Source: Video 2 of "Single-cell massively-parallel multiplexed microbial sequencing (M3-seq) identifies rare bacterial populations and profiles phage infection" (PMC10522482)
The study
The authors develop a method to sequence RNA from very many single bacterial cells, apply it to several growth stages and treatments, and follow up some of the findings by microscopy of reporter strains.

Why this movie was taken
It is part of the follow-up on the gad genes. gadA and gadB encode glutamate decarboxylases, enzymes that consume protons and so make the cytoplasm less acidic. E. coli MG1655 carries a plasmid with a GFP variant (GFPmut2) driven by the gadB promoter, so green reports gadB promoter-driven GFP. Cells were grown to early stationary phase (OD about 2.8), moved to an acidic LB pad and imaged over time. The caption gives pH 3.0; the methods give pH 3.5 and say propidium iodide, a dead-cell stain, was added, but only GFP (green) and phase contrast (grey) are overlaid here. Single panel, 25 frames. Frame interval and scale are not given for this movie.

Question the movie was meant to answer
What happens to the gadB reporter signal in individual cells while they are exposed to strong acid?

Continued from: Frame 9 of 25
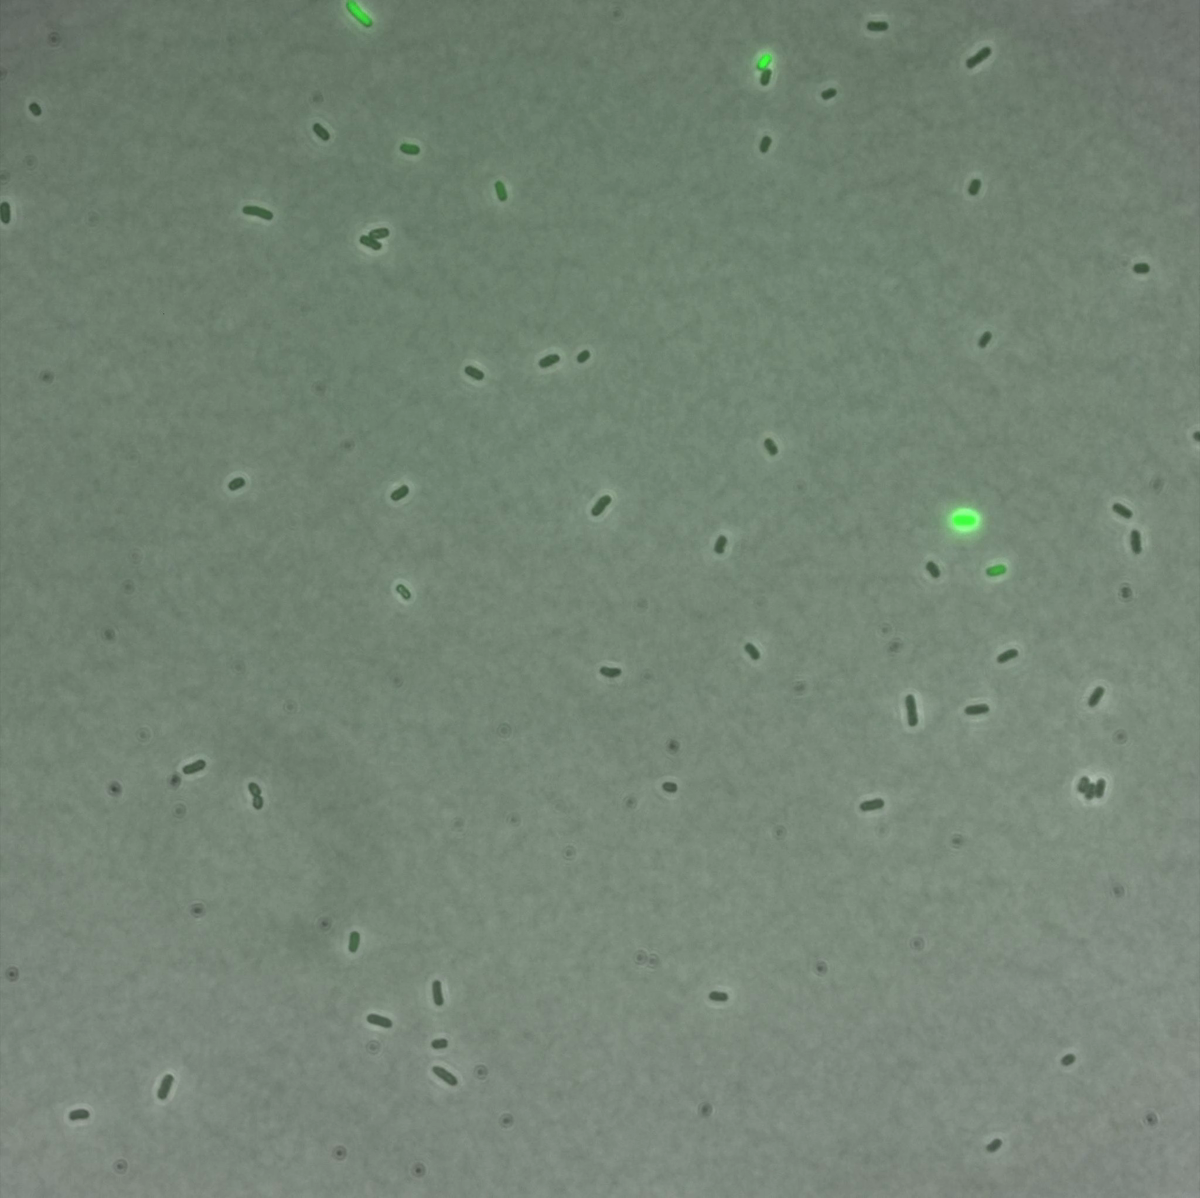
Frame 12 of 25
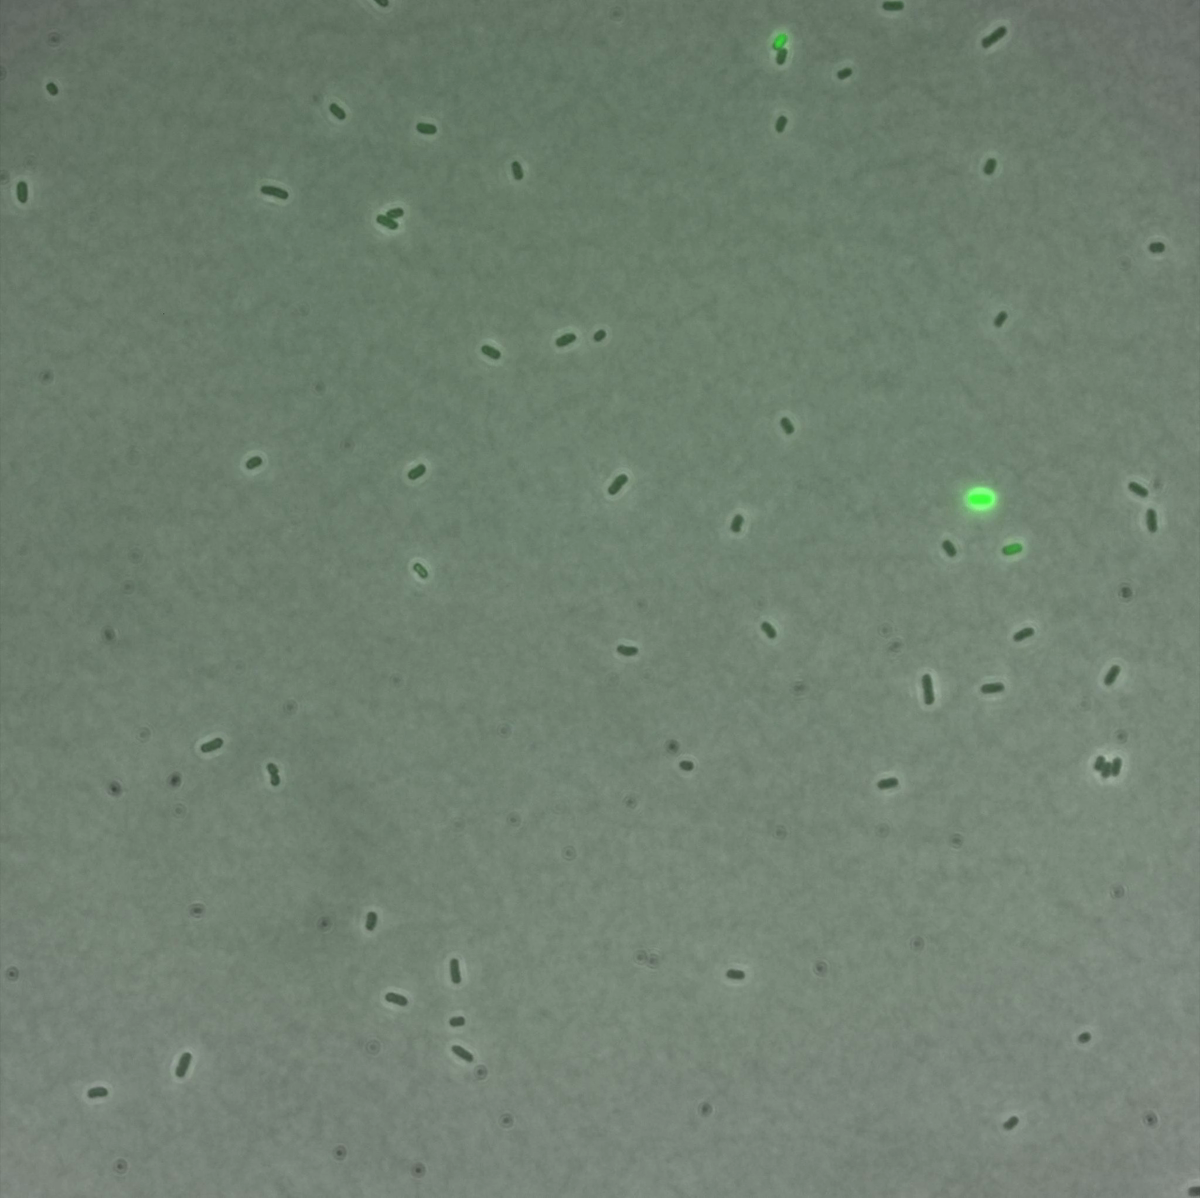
Two brighter reporter cells abruptly lose their GFP, most likely because their envelope or pH control fails. The weaker reporter-positive cell falls to near background within one frame and turns pale inside. In that same frame the strong cell near the field edge drops by more than half, and it is dark one frame later. Fainter cells also lose their signal, and another is fading. Photobleaching or defocus should affect cells more evenly, so neither explains these separate losses.

The reporter-poor majority finishes collapsing: about a dozen more rods shorten, so about 41 of 43 scored rods are now shorter and mostly grainy. The touching-pair rod that turned pale is dark again, but it is shorter and grainy, so it has not recovered its earlier state.

A proton influx would quench GFPmut2 and could unfold it, while leakage through a permeabilised envelope is also possible; propidium iodide could help decide, but is not shown. High reporter signal did not protect the edge cell for long. The brightest cell, the strong cell touching its dark neighbour and the intermediate cell retain GFP, the last two dimmer.

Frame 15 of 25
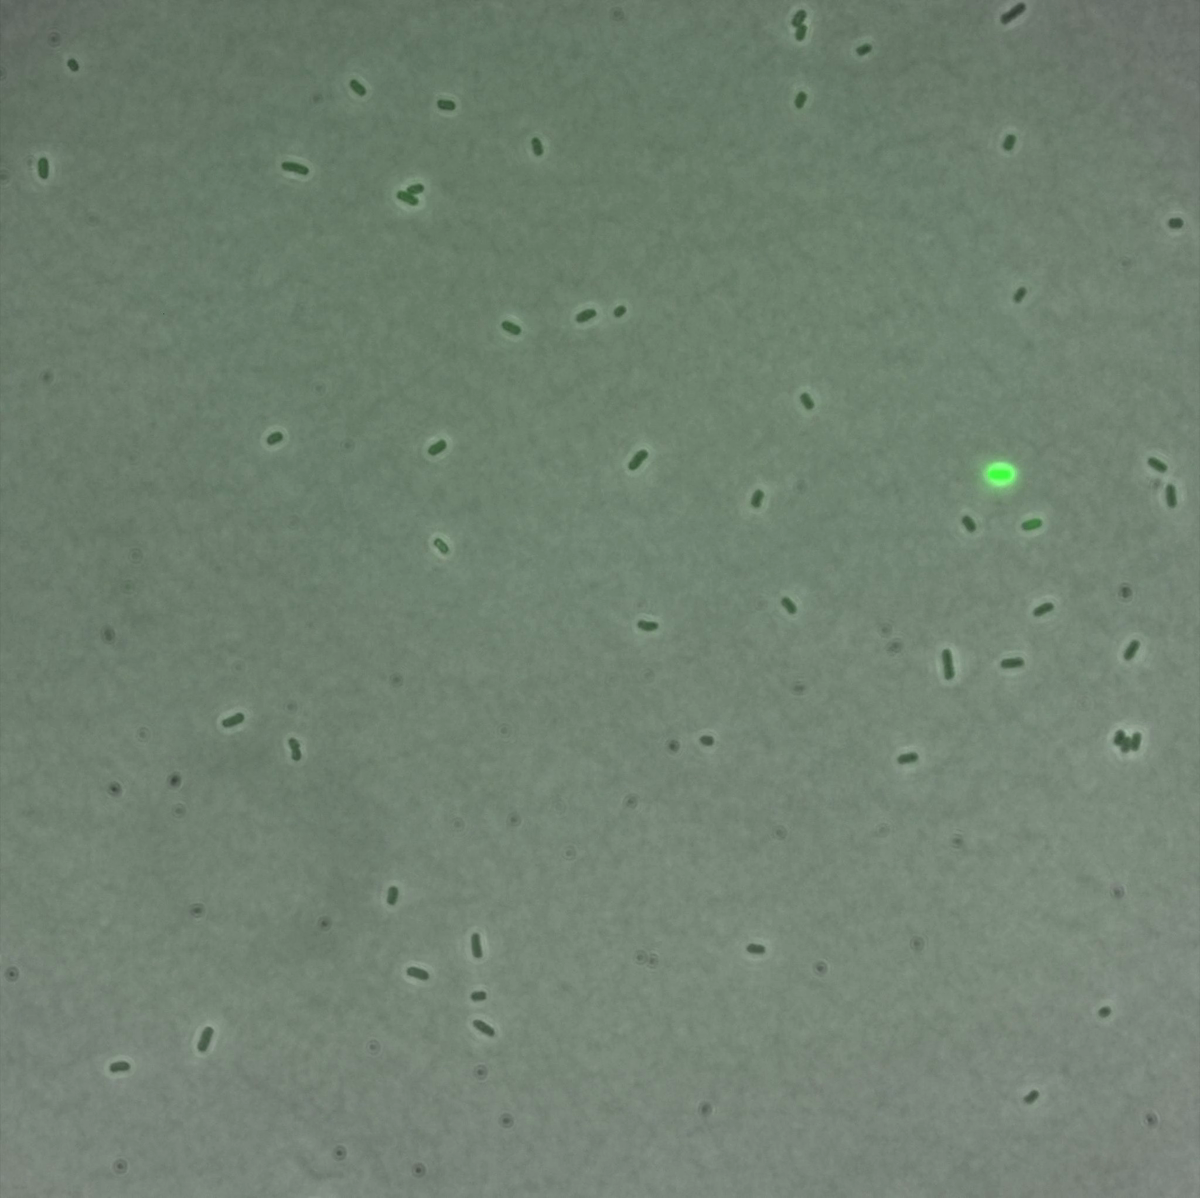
The strong reporter cell touching a dark neighbour now loses its GFP signal, making it the second of the three initially strong cells to do so. The dimming in my last note was probably the start of this collapse: its signal falls steeply in the next frame and is near background one frame later, exactly when its interior turns pale inside a dark rim. The faint cell that was fading behaves the same way, losing its last GFP as it pales and then shortening. Neither cell bursts, but GFP loss together with paling and shortening points to envelope failure, with protons entering and GFPmut2 quenched, unfolded or leaked. Promoter shutdown alone would not remove a stable protein this fast.

These fluorescent cells are collapsing after almost all the reporter-poor rods, so stronger reporter signal goes with later failure here, although the edge cell failed earlier. The intermediate cell is still smooth but has lost about a third of its remaining GFP over this interval, so its decline is speeding up. The brightest cell stays saturated and full length. No dark cell has switched on, and no rod has divided.

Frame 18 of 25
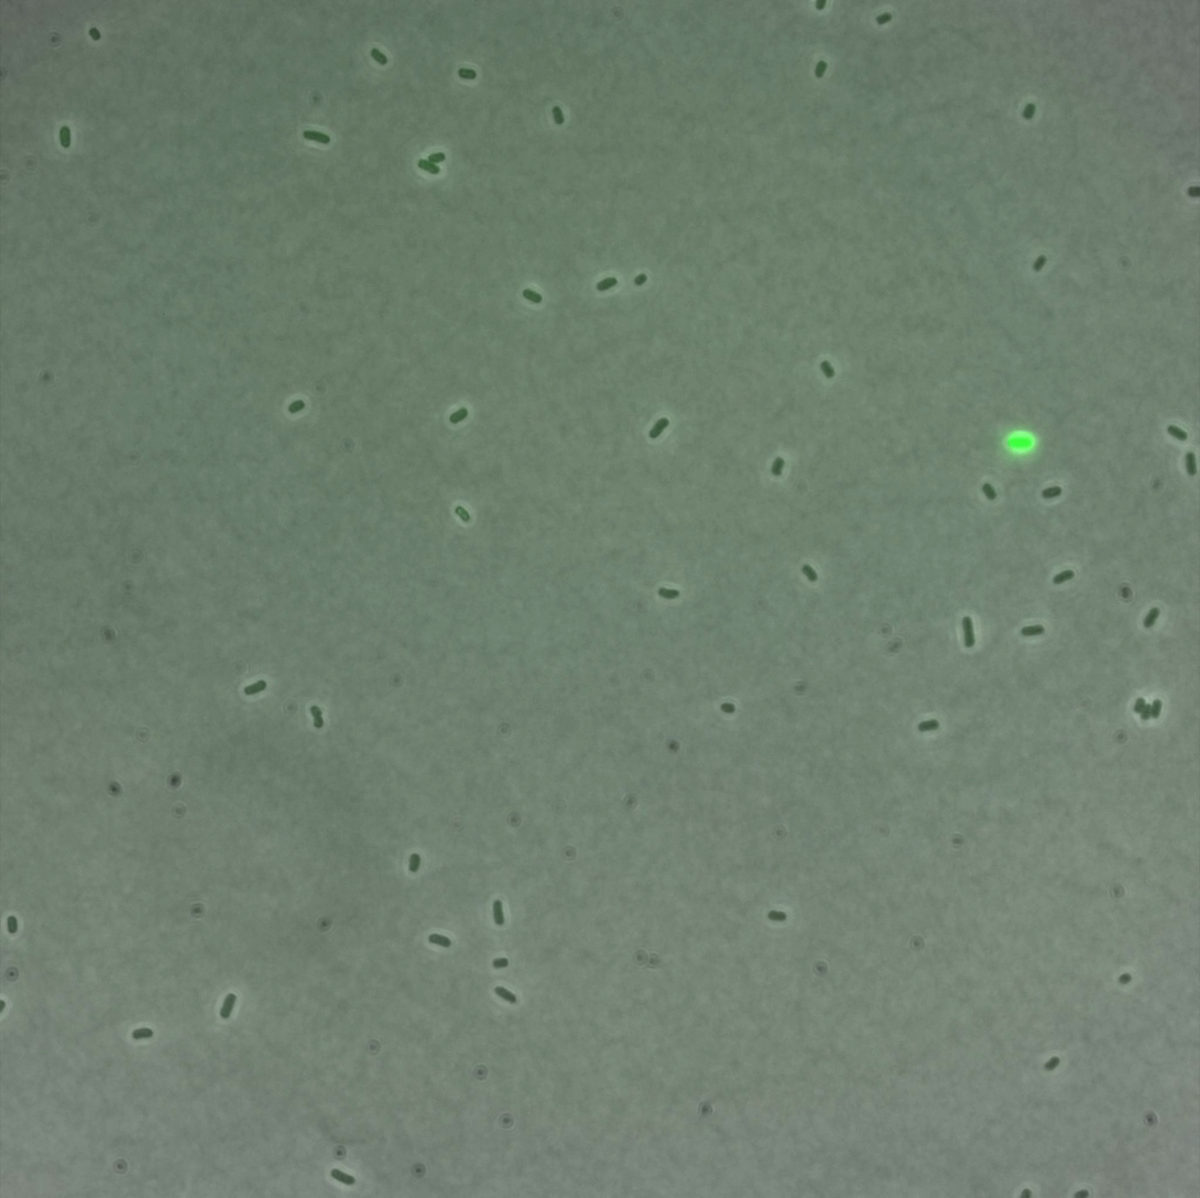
The intermediate cell beside the brightest one now loses its remaining GFP signal, and it goes abruptly: still fluorescent at the start, it is near background one frame later and does not recover. In that same frame its interior turns pale, and by the end of the interval it has begun to shorten, the sequence already seen in most other rods. Slow dimming followed by a sudden drop suggests that proton entry is partly offset for a time, then the envelope or pH control fails and GFPmut2 is quenched, unfolded or leaked. The cell does not burst, so gross lysis did not cause the loss.

The brightest cell is the only clear reporter-positive cell left, and it also keeps its full length and shows no pale phase, so it is probably the only intact rod among those followed. Its persistence could reflect better pH control or simply so much GFP that partial quenching stays hidden; its glow is slightly tighter, too little to call decline in a saturated cell. No dark cell has switched on, and none visibly grows or divides.

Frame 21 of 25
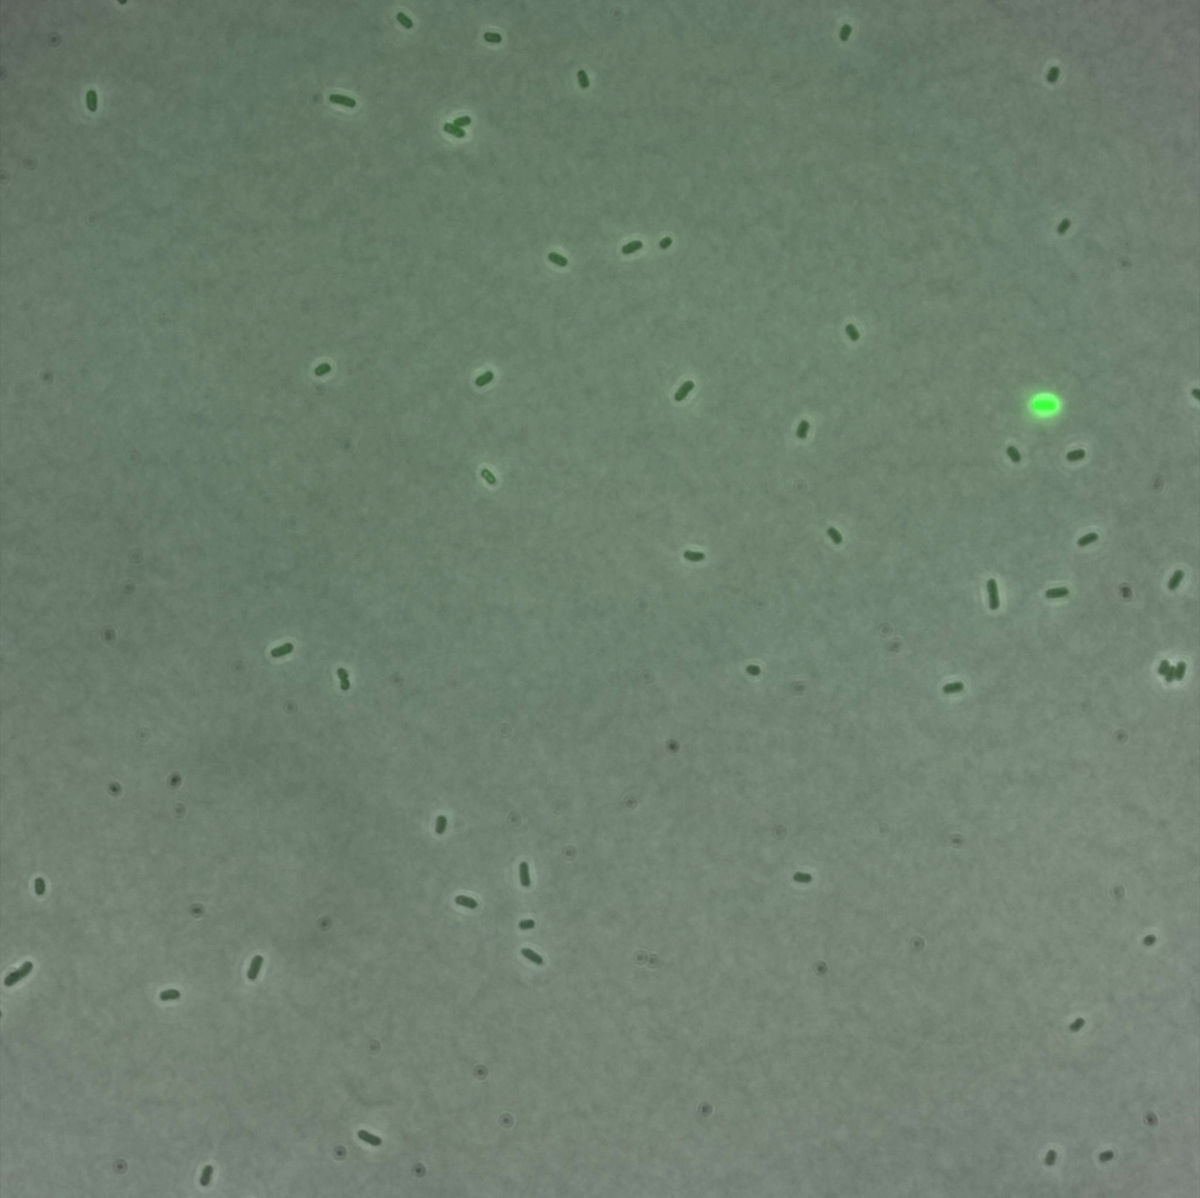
The one remaining strongly fluorescent cell still holds its GFP and its full length, while the cells that lost theirs show no recovery. The small rod beside it, the former intermediate cell, has darkened again after its pale phase but settles about 10% shorter and stays near background, so its collapse was not a passing dip in cytoplasmic pH. GFP that is only quenched should brighten again if a cell restores its pH. The continued darkness and the lasting shortening suggest that these cells stay acidified and without normal turgor, or that their GFP has been unfolded or lost.

The surviving cell's glow is no tighter than before, perhaps slightly broader, so the tightening in my last note was not the start of a decline. Its core is saturated, so it may be holding its pH or simply have enough GFP to mask partial quenching. One survivor cannot show that high gadB expression protects.

No dark cell has switched on, and none has visibly grown, divided or newly turned pale. The long rod or end-to-end pair at the field edge drifted in; it did not form here.

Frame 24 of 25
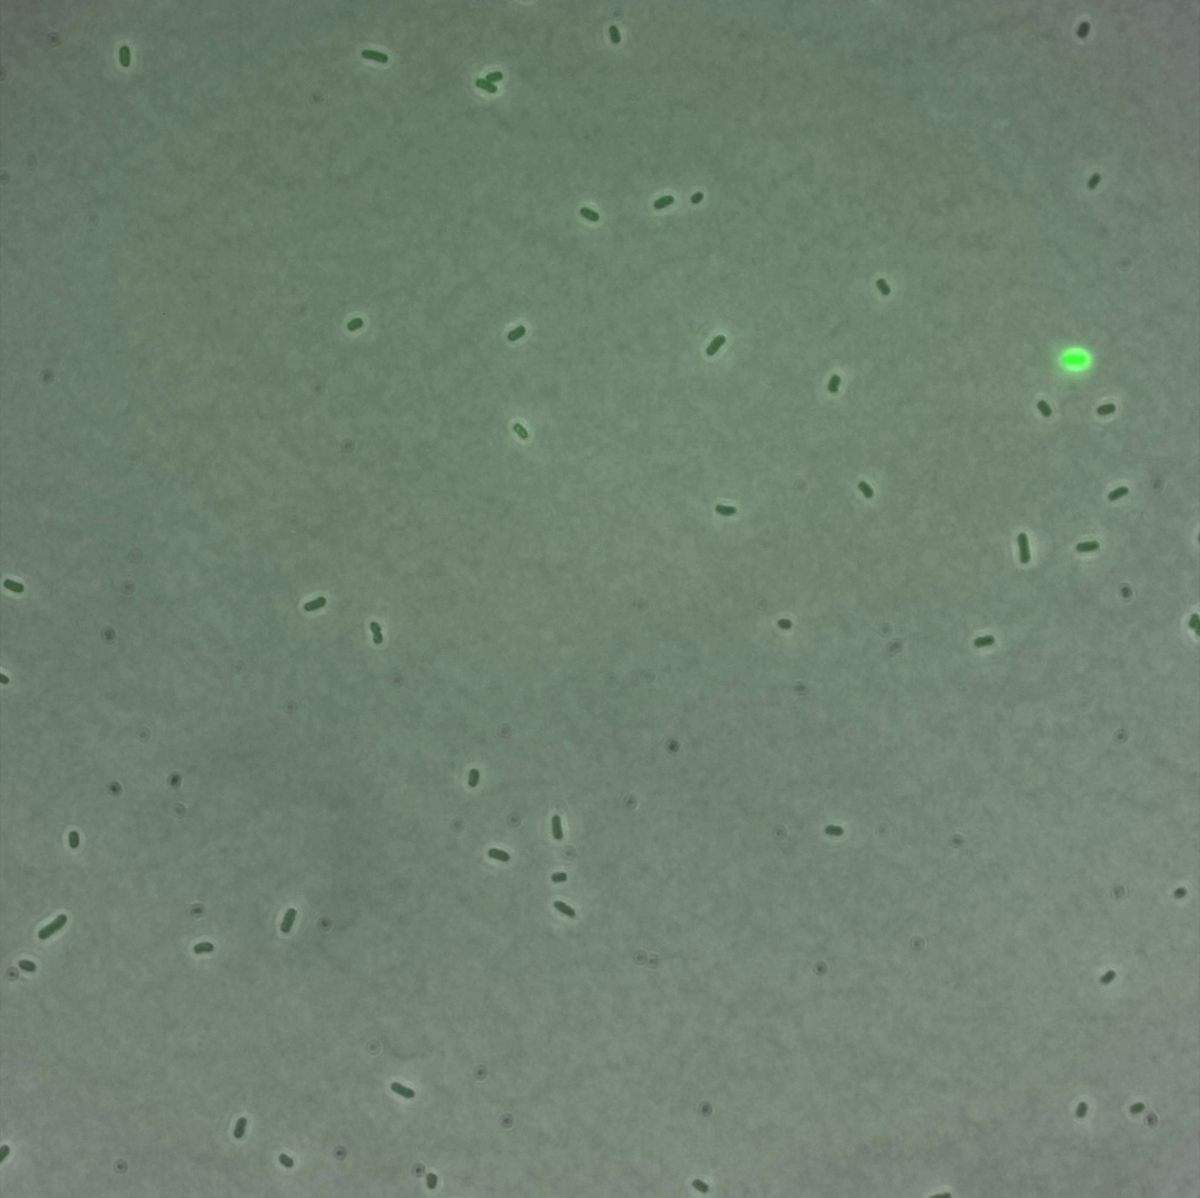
The population has settled: the single strong gadB reporter cell keeps its GFP through all of this interval, and none of the cells that lost signal regains it. The survivor shows no partial fade and remains full length, but its core is still saturated, so a slow decline in cytoplasmic pH could remain hidden. Its dark neighbours sit in nearly the same acid environment, so its persistence probably reflects its own state, such as its Gad enzyme level, envelope integrity or glutamate supply.

The dark rods stay short and grainy, with no growth or division, and the pale-centred cell is little changed. With little GFP to lose, the reporter-poor rods cannot report their pH by fluorescence, but their earlier paling and shortening show when they failed. That allows a limited comparison: nearly all of them collapsed before the strong cell touching a dark neighbour and the intermediate cell did. A very slight rise in signal is shared by many rods and is not switching on. Their darkness does not exclude gadB transcription, because acid could block translation or quench any new GFP.

